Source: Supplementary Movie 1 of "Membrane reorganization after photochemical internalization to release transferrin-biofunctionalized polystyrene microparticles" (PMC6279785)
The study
The authors use cultured SKBR3 human breast cancer cells, which overexpress transferrin receptors, to test photochemical internalization. In this method a light-sensitive compound (the photosensitizer AlPc) is taken up by cells and excited with red light, with the aim of letting cargo out of endosomes and lysosomes. They ask how the treatment affects the membranes of these compartments.

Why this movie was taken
It is the control of a set of three movies made with soluble transferrin, without microparticles; the other two use 1 and 2 µg/ml AlPc. Here, as we read the text, cells had 20 µg/ml transferrin-Alexa Fluor 488 for 20 h without AlPc, were washed, kept 4 h in fresh medium, and given 30 s of red light (620–630 nm). The only marker is the labelled transferrin (green dye, shown in grey); discrete dots are transferrin inside endosomes or lysosomes. Single panel, widefield fluorescence microscope. The paper compares 0 and 7 min after irradiation; exact frame interval and scale are not given.

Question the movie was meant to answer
What happens, if anything, to the distribution of the transferrin signal in cells after red light without photosensitizer?

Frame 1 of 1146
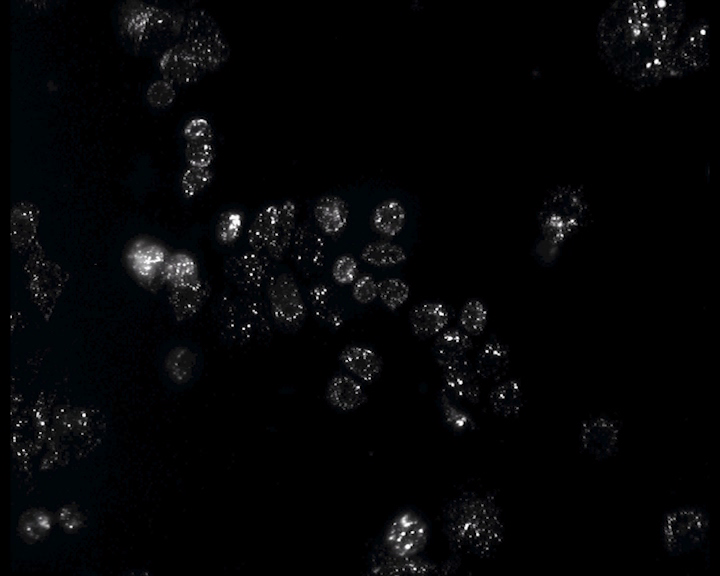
These SKBR3 breast cancer cells carry abundant transferrin receptors, which bind iron-loaded transferrin at the plasma membrane and bring it in through clathrin-coated pits. In other cells, acidic early endosomes strip off the iron, and receptor and transferrin usually recycle to the surface within tens of minutes. After 20 h of loading and a 4 h chase, the transferrin still inside is therefore probably a slowly cleared pool, much of it in late endosomes and lysosomes, though this single marker cannot tell those compartments apart.

In photochemical internalization, red light excites AlPc in these membranes, and the reactive oxygen it makes damages them enough to release cargo into the cytosol. This control has no AlPc, so it asks whether light alone disturbs the vesicles.

At the start, most cells hold transferrin in discrete puncta with little signal between them, so the membranes are still confining it. In several cells the puncta ring a darker centre, probably the nucleus. Load varies greatly, from sparse dots to dense clusters. A few rounded, bright cells, notably a pair beside the central group, also show a haze; this may be out-of-focus vesicles in widefield or cytosolic transferrin in already unhealthy cells, so it cannot be credited to the light.

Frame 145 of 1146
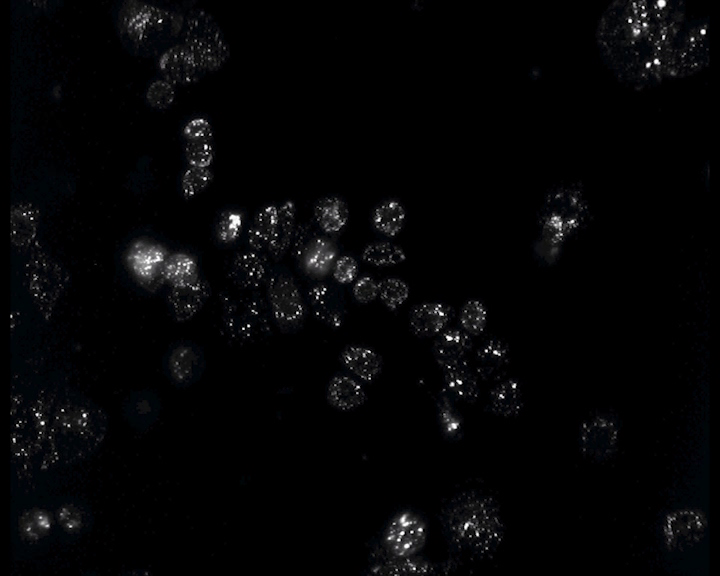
The transferrin vesicles stay intact in almost every cell: the puncta remain sharp and in nearly the same arrangement, with no spreading glow between them. No step marks the red light in these frames, so I cannot say whether it has already been given.

The one conspicuous change is a cell arriving, not a vesicle opening. A faint, broad haze appears over the central group, brightens beside and over a small round cell, then shifts onto its neighbour and sharpens into a cell with its own bright puncta. The small cell looks as it did before once the haze moves off, so it did not release its transferrin. Most likely a loosely attached or floating cell, perhaps unhealthy, drifted in from above and settled among the adherent cells. This shows that vesicles above the focal plane can mimic cytosolic haze, making that explanation more plausible for the hazy pair.

At the tip of the lower cluster, the bright end cell shifts its transferrin mass by about a fifth of a cell width and becomes more elongated, probably through movement or a shape change. A blur beside it sharpens into a small separate dot, and a very faint beaded strand lies between the two. The dot is probably a vesicle in a thin cell process or retraction fibre coming into focus.

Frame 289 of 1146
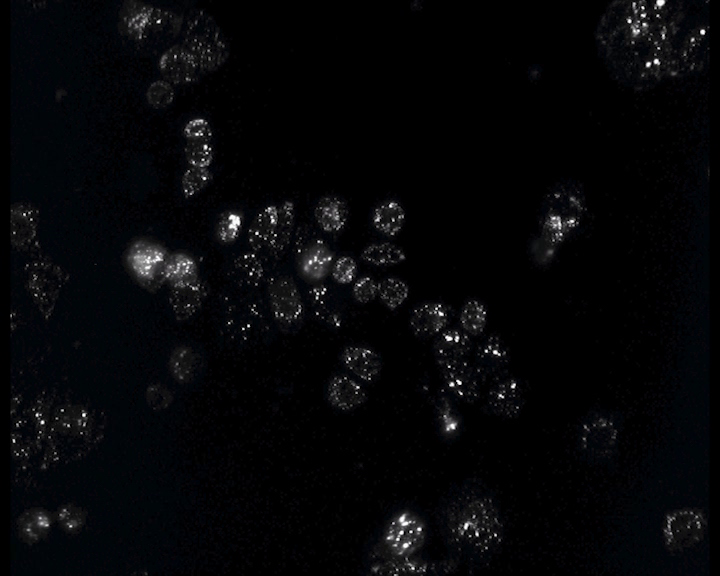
The endosomes and lysosomes keep confining their transferrin. In well-focused cells the puncta stay discrete and often still surround a dark centre, with no cell-wide switch to diffuse signal. Puncta shift slightly within cells of the lower cluster, as expected if vesicles are still transported and cells creep, but sampling this sparse cannot separate the two. Puncta dim by roughly 10 to 20% in cells at the left edge, in the small round cell beside the upper-left group and in the upper cell of the adjacent pair, without a growing glow between their dots, so uneven bleaching or a small focus change is more likely than leakage. I still see no sign of when the red light was given.

A second cell seems to be settling. Below the dim isolated cell left of the central group, a faint blur gradually moves toward that neighbour and resolves into a small rounded cell with weak, patchy signal. It probably sank into focus, like the earlier arrival. That first arrival has shifted slightly and looks rounder, with puncta still visible through its haze, consistent with a loosely attached cell.

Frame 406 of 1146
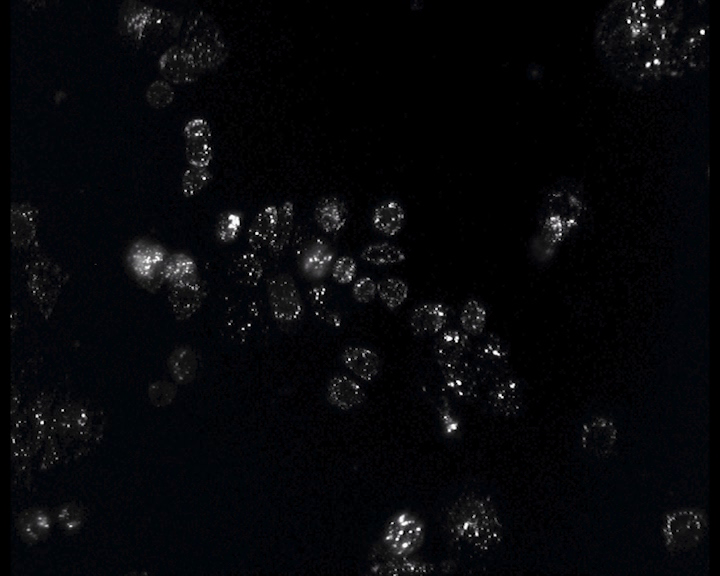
The cells still hold their transferrin inside intact vesicles, and little has changed over this interval. The two adjacent cells below the central group keep distinct puncta with no rising glow between them, and most bright dots of the lower cluster can be matched from start to end. Small shifts of puncta remain compatible with slow vesicle transport, cell creep or slight focus change.

The recently settled cell makes a last short approach to its isolated neighbour and then all but stops beside it, so it has probably come to rest. Its faint puncta stand out less, but its overall signal does not rise, and its neighbour's dots hardly fade. Puncta dim by about a tenth in the small round cell beside the upper-left group, in left-edge cells and in the upper cell of the adjacent pair. Release from a few vesicles cannot be excluded, but it should brighten the cytosol, and these cells do not clearly gain diffuse signal. Uneven bleaching or defocus is more likely.

The first arrival stays in place with its haze and puncta, so it too has probably come to rest. No further cell lands, and nothing yet marks the red light.

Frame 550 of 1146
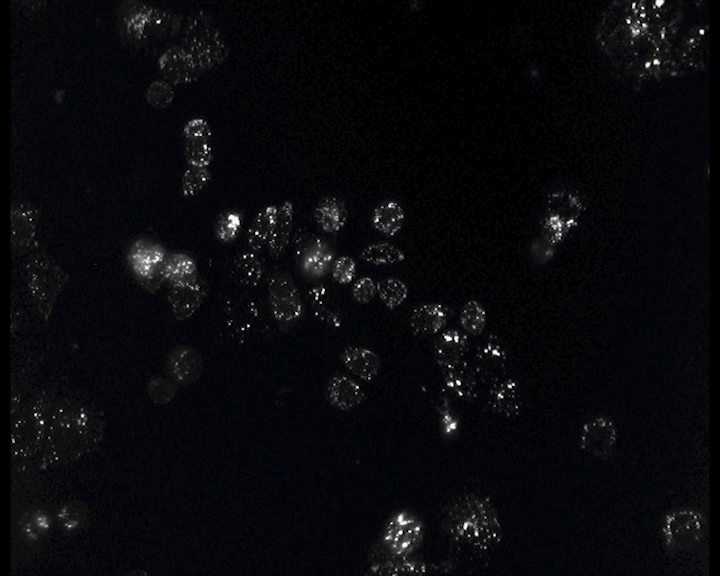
The vesicles still confine their transferrin, and the system is close to static over this interval. Even individual bright puncta in the lower cluster can be matched from start to end with only small shifts, and the lone cell to its right keeps its ring of dots around a dark centre. Widespread membrane rupture should dim the puncta while the cytosol and probably the nuclear region brighten, and neither happens here. Such stable positions would fit a slow, late endosomal or lysosomal pool, although sparse sampling would miss quick back-and-forth transport.

The hazy body beside the bright cell right of the central group becomes slightly rounder and more distinct from its neighbour. It is probably another loosely attached cell, or a large bleb, shifting or coming closer to focus; its haze does not spread into the neighbour, whose puncta remain bright. The weakly loaded isolated cell still shows dots, which argues against complete release there. The red light remains unmarked.

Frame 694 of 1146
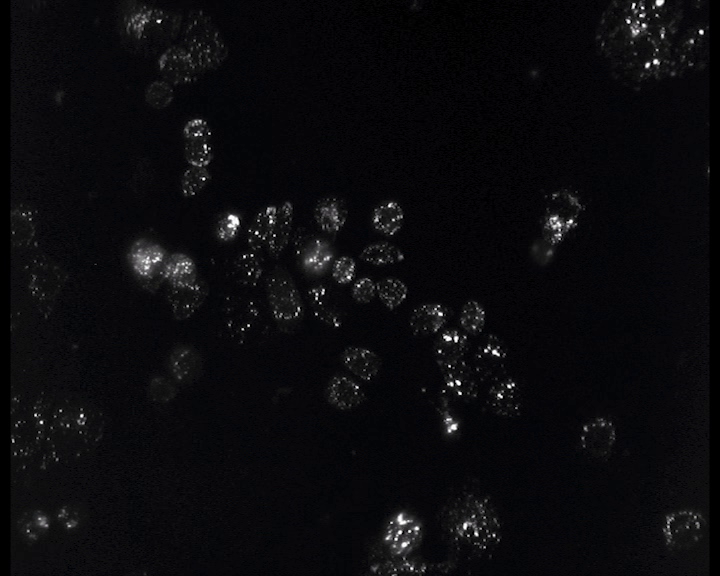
The endosomes and lysosomes still hold their transferrin, and the arrangement is nearly unchanged: the lower cluster, the adjacent pair and the lone cell with its ring of dots all keep discrete puncta. The large oval cell in the central group keeps its row of edge puncta over an interior that hardly changes, so nothing there points to release.

The slow fading depends more on where a cell lies than on how much transferrin it carries. Puncta lose about a tenth of their contrast in left-edge cells, in the small round cell beside the upper-left group and in the adjacent pair, while the lower cluster holds steady and the weakly loaded ringed cell becomes slightly brighter. Uniform bleaching or faster recycling from weakly loaded cells would not give that pattern; uneven bleaching or a slightly tilted focal plane, together with display rescaling, probably does.

The hazy body beside the bright cell right of the central group keeps the bright spot it already had on the side facing that cell, and a second, fainter patch emerges on its far side. It may be tilting or settling so that vesicles come nearer focus, which favours a loosely attached cell over an empty bleb. No abrupt change reveals the red light.

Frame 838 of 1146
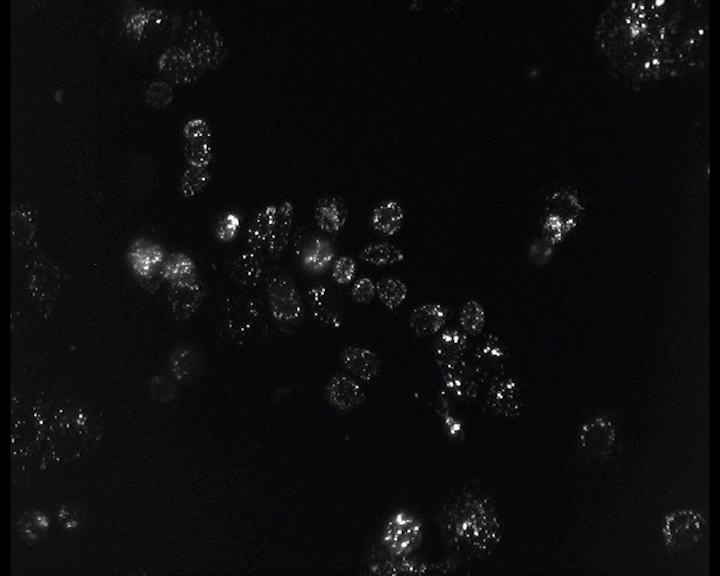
The endosomes and lysosomes continue to confine their transferrin, with no cell switching to a diffuse signal. The adjacent pair below the central group and the lone cell with its ring of dots keep discrete puncta over dim cytosol, and small rearrangements within cells still fit slow vesicle transport, cell creep or slight focus change. In the large oval cell the interior and edge puncta are also nearly unchanged, arguing against wholesale release.

The clearest movement is at the tip of the lower cluster, where the bright end cell shifts slightly outward while the small separate dot beside it moves the other way, mostly in the later part of the interval. The faint strand running from the end cell toward the dot tilts as the dot moves, as expected if the two are joined. This favours a vesicle in a thin process or retraction fibre over a free fragment. The dot and the end cell's mass both stay compact, so this is not leakage. The red light remains unmarked.

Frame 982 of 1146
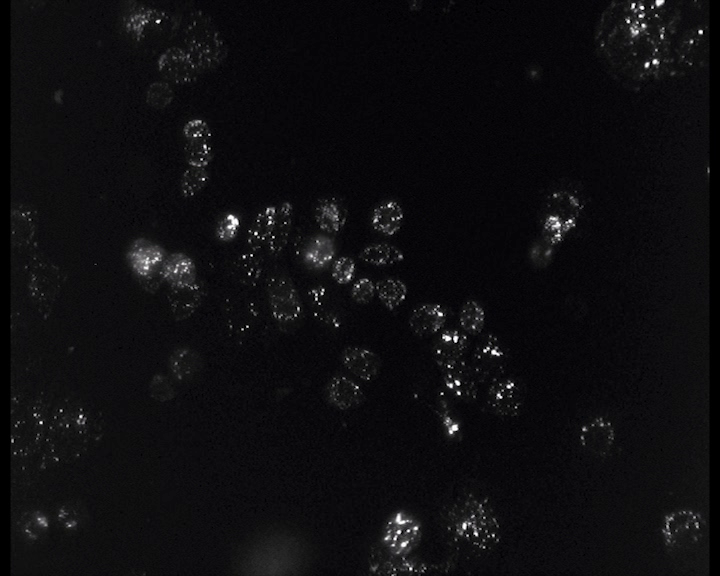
The endosomes and lysosomes still confine their transferrin in all the cells that can be followed. The adjacent pair below the central group, the lower cluster and the lone cell with its ring of dots keep discrete puncta over dim cytosol. In the bright cell at the bottom edge, the large puncta keep the same arrangement almost one for one, so its vesicles are held in place as well as intact.

The first arrival in the central group is the exception. Its puncta shift relative to one another in the later part of the interval, leaving a dimmer, hazy rounded region beside them. They stay compact and the glow between them hardly changes, so this rounded, loosely attached cell is probably rolling or changing shape rather than leaking.

A broad, featureless haze appears near the bottom-edge cell only at the end of the interval, over ground that held no cell. It resembles the haze that preceded the first arrival, so it is probably another loosely attached or floating cell well above the focal plane. No neighbour loses its puncta, which argues against leaked transferrin as its source.

The strand at the tip of the lower cluster persists, with the dot still beyond its visible end. The red light remains unmarked.

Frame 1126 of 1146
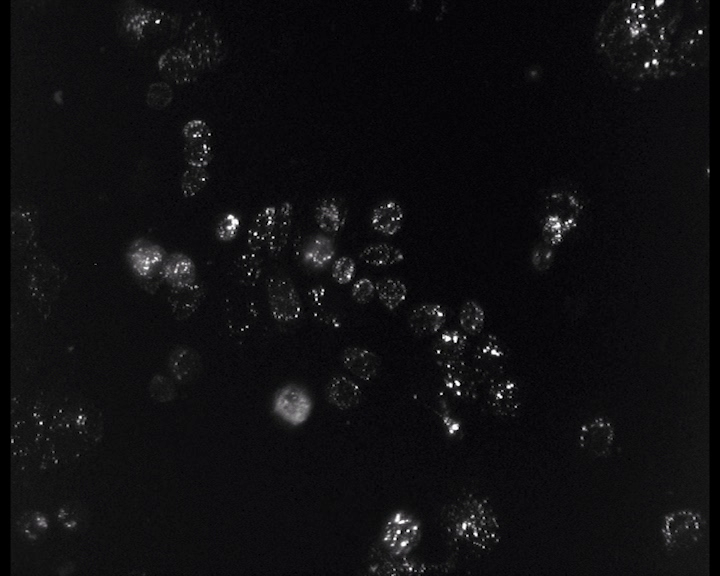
The haze seen beside the bottom-edge cell was a loose cell, which now lands in open ground next to the adjacent pair. It drifts toward the pair while shrinking and sharpening, and its sideways travel slows almost to a stop as its outline resolves. This fits a cell carried by gentle flow as it sinks, then slowed near the substrate, rather than one crawling. Its transferrin looks bright and mottled between poorly separated spots. Stacked vesicles in a round cell could cause this, but some cytosolic transferrin in an unhealthy cell is possible; it was not followed from the start, so the signal cannot be tied to the light.

The resident cells still confine their transferrin in discrete puncta. The hazy body beside the bright cell right of the central group now shows a rim and small spots, supporting a separate cell over a bleb. So near the end, no widespread release is visible, as expected if red light alone spares these membranes, though the irradiation time remains unmarked.

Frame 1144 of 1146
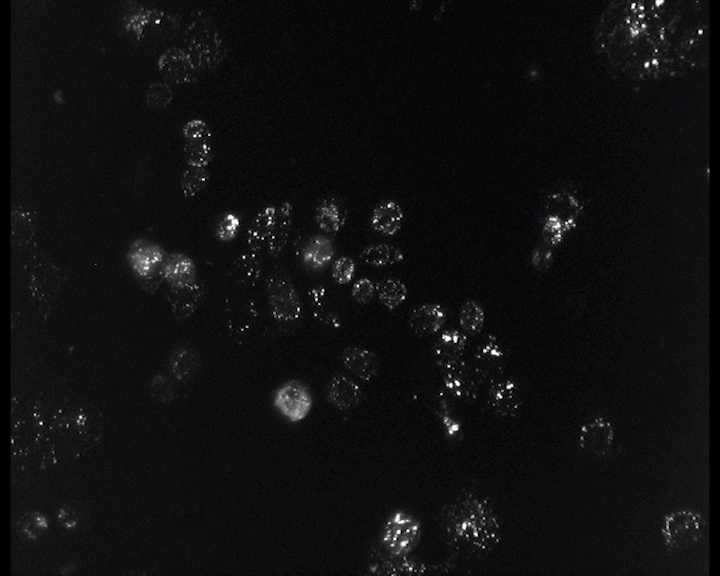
The newly landed cell has almost stopped and is settling in place. It shifts only slightly, while its edge sharpens and small bright spots become easier to pick out within its mottled signal. So at least part of its transferrin is probably still in vesicles, some of which are coming into focus as the cell rolls or sinks a little. The strong glow between the spots persists, so cytosolic transferrin in an unhealthy cell remains possible.

The resident cells do not visibly change; their endosomes and lysosomes still hold transferrin as discrete puncta over dim cytosol. Across the movie, the conspicuous new haze came from arriving cells, with no resident cell visibly switching from puncta to a diffuse signal. If the red light was given during this recording, as the design implies, light without AlPc caused no widespread release. Leakage from a few vesicles, or membrane damage too small to let transferrin out, could go unseen.

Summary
SKBR3 cells take up transferrin by receptor-mediated endocytosis. After 20 h of loading and a 4 h chase, what remains is probably a slowly cleared pool, much of it in late endosomes and lysosomes. Without AlPc, red light should produce little membrane-damaging oxidation there. Frame interval is unknown, so times are frame numbers.

From frame 1 to 1144, resident cells keep transferrin in discrete puncta over dim cytosol, often around a dark, probably nuclear, centre. Many bright puncta stay in nearly the same places, with small shifts that fit slow transport, cell creep or focus change. Puncta fade by about half in several left-edge cells and in the upper cell of the adjacent pair, but hold or gain contrast in much of the lower cluster and in the lone ringed cell. The fading cells gain no glow between their dots, so uneven bleaching or defocus with display rescaling is more likely than release.

The conspicuous changes are arrivals. A hazy cell settles in the central group by frame 145, and a dim one lands beside the isolated weak cell by 289. Haze near the bottom at 982 becomes a bright, mottled cell beside the adjacent pair by 1126.

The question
The transferrin distribution does not visibly change: it stays punctate, with no resident cell switching to diffuse signal. Frames 1, 289, 694, 982 and 1144 show this best in the lower cluster, the bright bottom-edge cell and the lone ringed cell. Of 27 cell regions measured, only the one where the last cell landed gained clear signal between puncta; in the companion AlPc movies, 32 of 39 (1 µg/ml) and 27 of 30 (2 µg/ml) regions did. The bright diffuse cell at 1144 arrived from outside the focal plane, so it is not evidence of light-induced release.

The movie argues clearly against widespread release during the recording, but no frame marks the red light, so "after irradiation" rests on the design. Leakage from a few vesicles, or damage too small to release transferrin, could be missed.

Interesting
First, the cells that arrive by 145 and 1126 have a strong glow between their spots. They may be dying cells with cytosolic transferrin, or healthy round cells, possibly mitotic, with stacked vesicles. That they arrived is near certain; their state is not. A viability dye, DNA stain and confocal sections would separate these.

Second, transferrin load differs greatly between neighbours from frame 1 onward. This could reflect receptor level, cell cycle stage or differences in recycling and degradation. The variation is clear, although focus contributes; its cause is a guess. Surface receptor staining and a pulse-chase in the same cells, with Rab11 and LAMP1 markers, would test it.

Third, at the tip of the lower cluster a small dot lies apart from the end cell, and a faint strand runs between them from about frame 31 onward, tilting when the dot moves before 838. It may be a vesicle in a retraction fibre or thin process, which would place endocytosed cargo outside the main cell body. I am moderately confident; membrane labelling and faster confocal imaging could confirm the connection.

